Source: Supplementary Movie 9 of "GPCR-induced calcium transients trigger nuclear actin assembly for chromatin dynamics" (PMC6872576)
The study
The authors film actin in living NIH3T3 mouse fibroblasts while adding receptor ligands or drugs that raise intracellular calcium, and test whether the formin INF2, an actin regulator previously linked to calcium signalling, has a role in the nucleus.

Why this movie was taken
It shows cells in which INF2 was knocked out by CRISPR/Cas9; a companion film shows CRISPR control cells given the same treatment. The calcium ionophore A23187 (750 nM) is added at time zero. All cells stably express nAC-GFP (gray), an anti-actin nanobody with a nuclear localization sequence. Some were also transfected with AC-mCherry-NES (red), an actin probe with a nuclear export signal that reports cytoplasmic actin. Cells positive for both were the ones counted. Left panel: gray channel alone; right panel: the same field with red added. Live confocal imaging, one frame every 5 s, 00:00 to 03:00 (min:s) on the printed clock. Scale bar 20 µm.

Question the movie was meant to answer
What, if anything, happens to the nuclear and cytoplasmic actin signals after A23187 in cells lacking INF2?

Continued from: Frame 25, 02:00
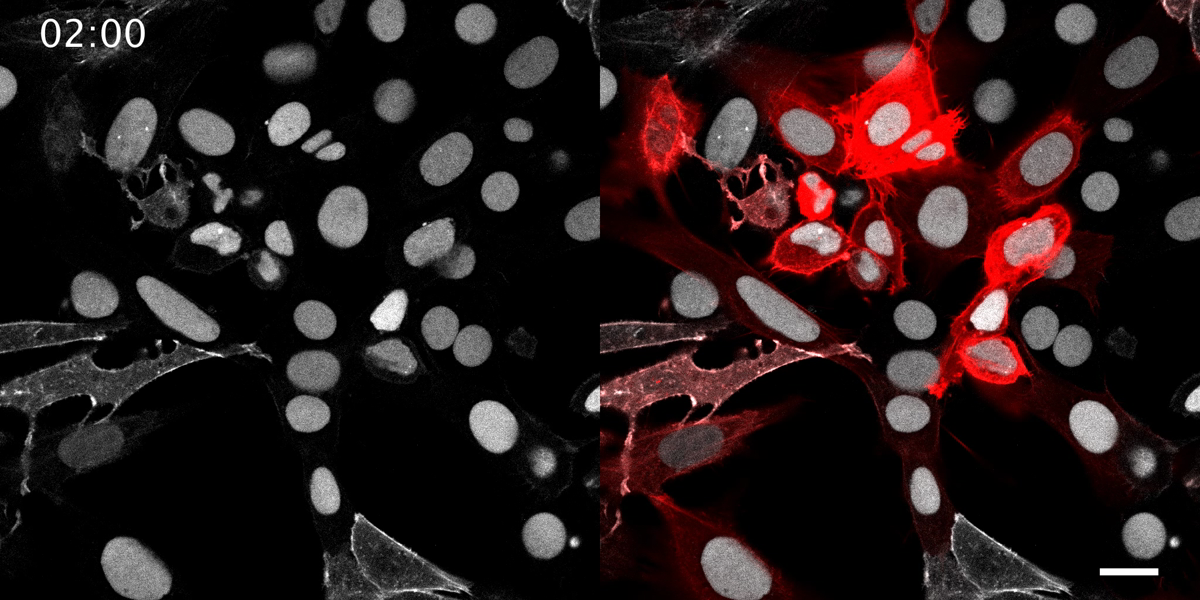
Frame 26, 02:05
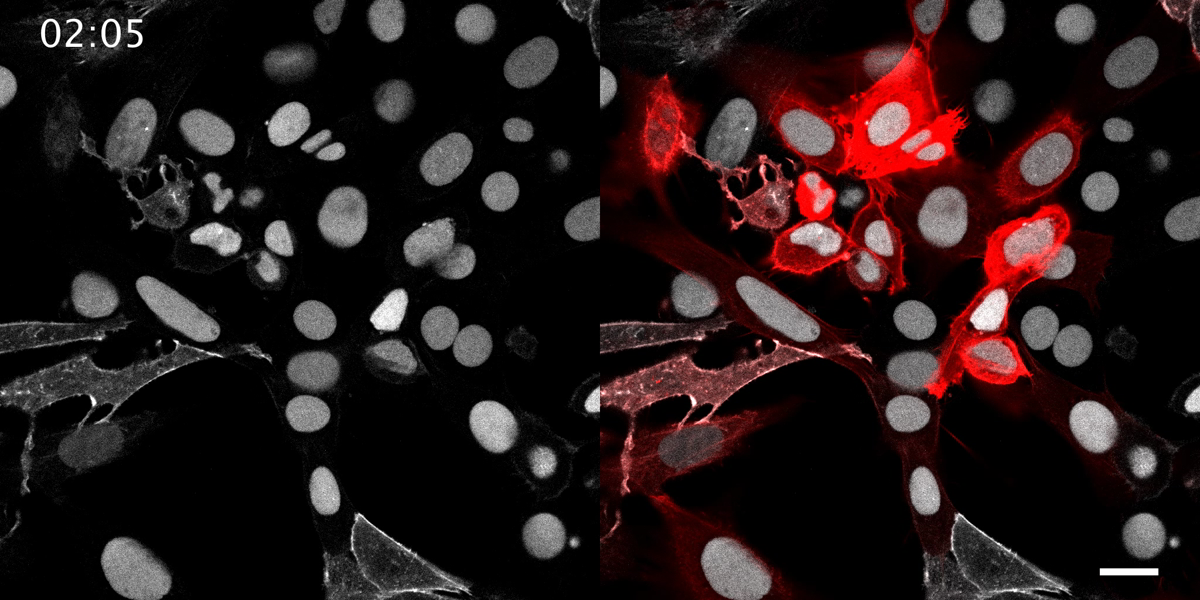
The knockout cells still assemble no detectable actin in either compartment at 125 s, and this step nearly repeats the one at 85 s. The large upper nucleus darkens, one of its two dots dims again and its faint streaks strengthen, the dark spot at the tip of the slim nucleus sharpens, the large central nucleus regains its shaded patch, and the strands beside the upper left rounded cell's nucleus brighten. Filament growth might explain streaks in one nucleus, but hardly the same set of features reappearing together in separate cells within 5 s. They are more likely fixed structures at particular heights, such as uneven nuclear roofs and small aggregates, brought back by a slight rise of the section, since the high-lying nucleus beside the compact cell brightens again too.

In the cytoplasm, AC-mCherry-NES still builds no new perinuclear ring, and the cortical margins and the upper left rounded cell's branched processes hold their positions. There is thus no sign of a delayed response beginning after two minutes.

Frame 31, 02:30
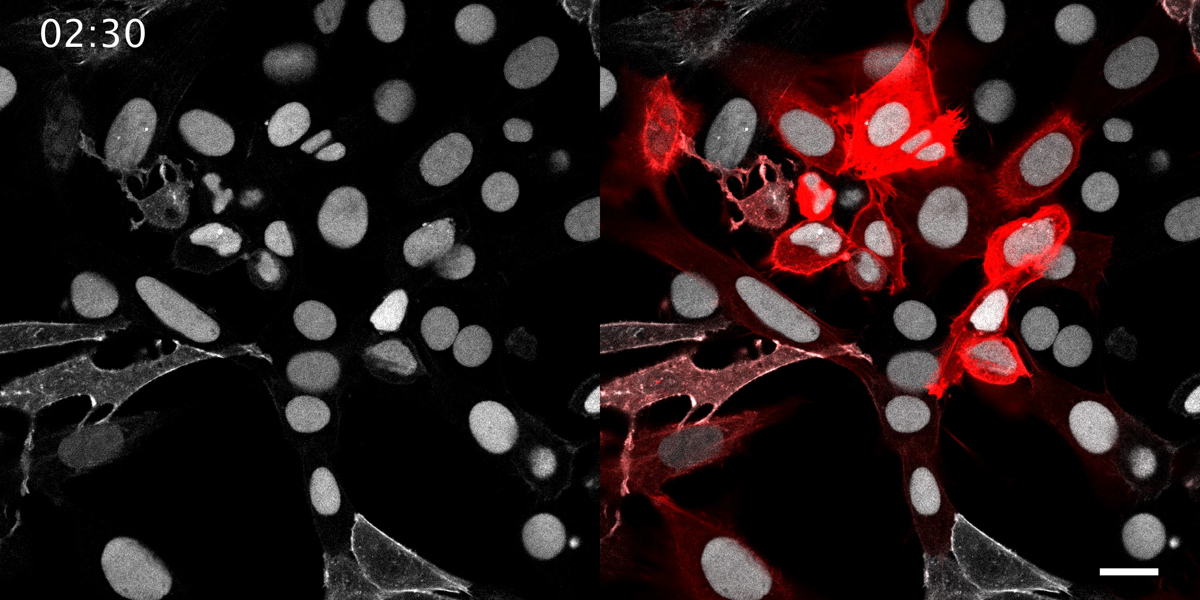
The knockout cells still assemble no detectable actin in either compartment between 125 and 150 s, so a late, INF2-independent response is becoming less likely, provided calcium did rise. nAC-GFP keeps an even fill in most nuclei. The large upper nucleus brightens slowly and holds its faint streaks without extending or linking them, and the dark spot at the tip of the slim nucleus and the groove in the compact lower cell's nucleus also stay, as expected for fixed surface relief.

The short strands beside the upper left rounded cell's nucleus dim slightly again. The same slow dimming followed the step at 85 s, and both times it accompanies a slow descent of the section, so a fixed cortical ridge leaving focus is likelier than filaments that assemble and disassemble.

Elsewhere, AC-mCherry-NES builds no new perinuclear ring, and margins and spikes hold their positions, showing neither cortical loss nor contraction.

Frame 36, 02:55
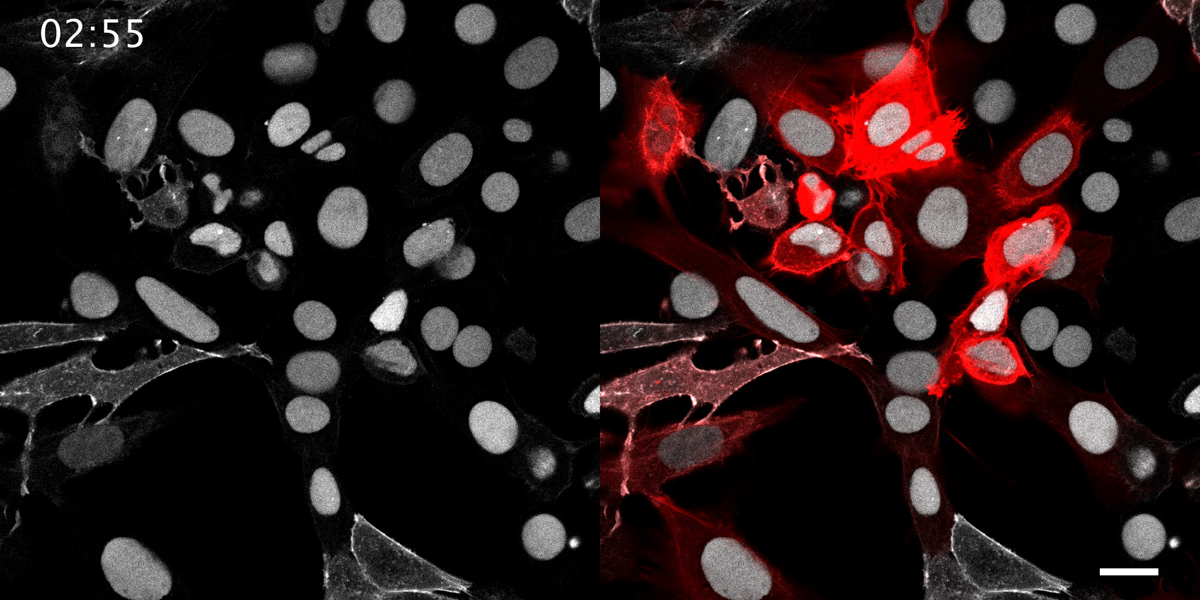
The knockout cells still assemble no detectable actin in either compartment between 150 and 175 s, leaving both close to their early state almost three minutes after the ionophore. In the large upper nucleus, both dots are visible and the faint streaks have neither lengthened nor linked up. The compact lower cell's groove also stays. Elsewhere nAC-GFP keeps its even fill, probably free probe plus probe bound to monomers, so very short or sparse filaments could be missed.

In the cytoplasm, AC-mCherry-NES forms no new perinuclear ring, and margins and spikes hold their positions. The strands beside the upper left rounded cell's nucleus dim further without spreading, which favours a fixed cortical ridge over new assembly.

Because several control cells do respond to the same dose, INF2 is probably required for calcium to trigger actin assembly in both compartments. Because INF2 is absent from the whole cell, this movie cannot tell where it acts. Later work places INF2 with SUN2 at the inner nuclear membrane and finds SUN2 needed for calcium-driven nuclear filaments (PMC11549082), which favours a site at the nuclear envelope.

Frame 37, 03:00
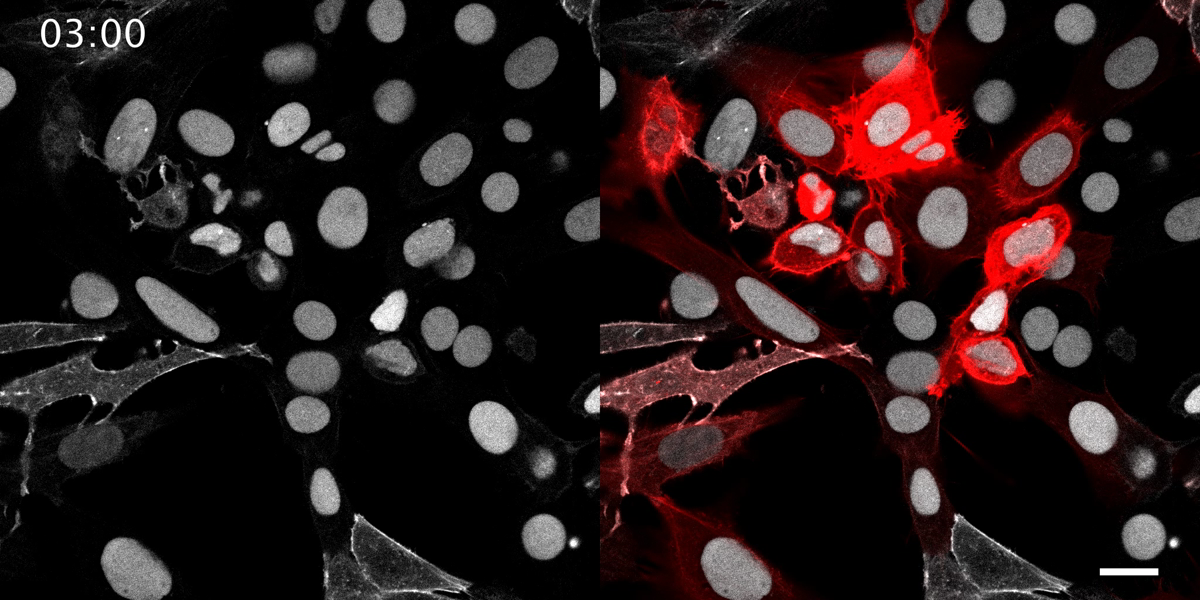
The knockout cells end the movie with no detectable actin assembly in either compartment, close to their state at 25 s. In this last 5 s, the large upper nucleus keeps both dots and its faint streaks, the slim nucleus keeps the dark spot at its tip, and the upper left rounded cell's strands do not spread. AC-mCherry-NES forms no perinuclear ring, and margins and spikes neither thin nor pull in.

The cells thus keep their existing cortex and fibres without INF2 but show no switch to new filaments after the ionophore. The weakest stretch is the first 25 s, when focal shifts could have hidden a very brief response. A burst like that in the companion control would not have been hidden, because its nuclear networks appear at about 20 to 25 s and remain visible past 90 s. The simplest reading is that calcium rises here too but lacks the formin that would turn it into filaments, probably in both compartments, though calcium itself was not recorded.

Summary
Fibroblasts hold actin in the nucleus and cytoplasm as monomers and filaments. From other work, a calcium rise lets the formin INF2 build a brief perinuclear and ER meshwork while cortical actin thins (PMC5140269). These cells lack INF2. At 00:00 most nuclei have an even nAC-GFP fill, while AC-mCherry-NES marks existing margins, spikes and fibres. Between 00:05 and 00:25 the section drops to the cell undersides and climbs back, moving some nuclei and basal stress fibres in and out of view. From 00:25 to 01:20, when control cells show the burst, neither compartment gains filaments. At 01:25 and 02:05 the section rises slightly, then settles slowly each time. Texture changes appear together in separate cells, including streaks in the large upper nucleus, which are probably uneven nuclear roofs entering the section. At 03:00 the dark spot at the tip of the slim nucleus is still present, no network has formed and the margins persist.

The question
Nothing detectable happens to either actin signal that can be credited to A23187. Nuclei gain no filament network or rim, and AC-mCherry-NES forms no new perinuclear ring and loses no cortex. Comparing 00:25, 01:20, 02:00 and 03:00, which lie at nearly the same height, shows this best; 00:00 gives the starting state. The companion control film gives the contrast: at the same dose several nuclei, though not all, build networks by about 20 to 25 s, strongest at about 35 s and fading after about 90 s. A pair of control cells with mislocalised nAC-GFP loses more than a quarter of its edge signal relative to the interior, fills with a fine meshwork, and largely recovers by 03:00. Comparable knockout cells keep their edge signal within about a tenth once the first focal shift is past. The movie therefore answers the descriptive question clearly for a lasting response, less so for the first 25 s, for sparse or very short filaments, and for saturated cells. Together with the control it supports INF2 being required, although this is one field of each, calcium is not reported, and only restoring INF2 would exclude other effects of editing. It cannot show where INF2 acts; later work places it with SUN2 at the inner nuclear membrane (PMC11549082).

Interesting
First, several cells have lobed or multiple nuclei, such as the brightest cell's oval nucleus with two slivers. INF2 loss might disturb division or nuclear shape, but transfection stress is equally possible. The shapes are clear, the cause unknown. Counting them in untransfected control, knockout and INF2-rescued cells would test this.

Second, some cells carry nAC-GFP along their cortex with little in the nucleus. The control film has such cells too, so INF2 loss is not needed for it. Their import may be failing, or the probe may be altered or trapped on cytoplasmic filaments. I am confident of the distribution only. An independent NLS reporter, together with probe sequencing, would separate these. They also serve as reporters of cortical actin.

Third, the rounded, blebbing cell at the right is a broad ring until 00:05 but a small profile by 00:10, and ends with little more than half its starting area. Its neighbours regain their starting appearance, and the later sections lie both below and above the starting height, so a change of focus alone is unlikely. It has probably shifted, partly detached or shrunk, perhaps because it was dying or was disturbed by the addition. Z-stacks with a calcium reporter and a viability dye, with and without ionophore, would decide.

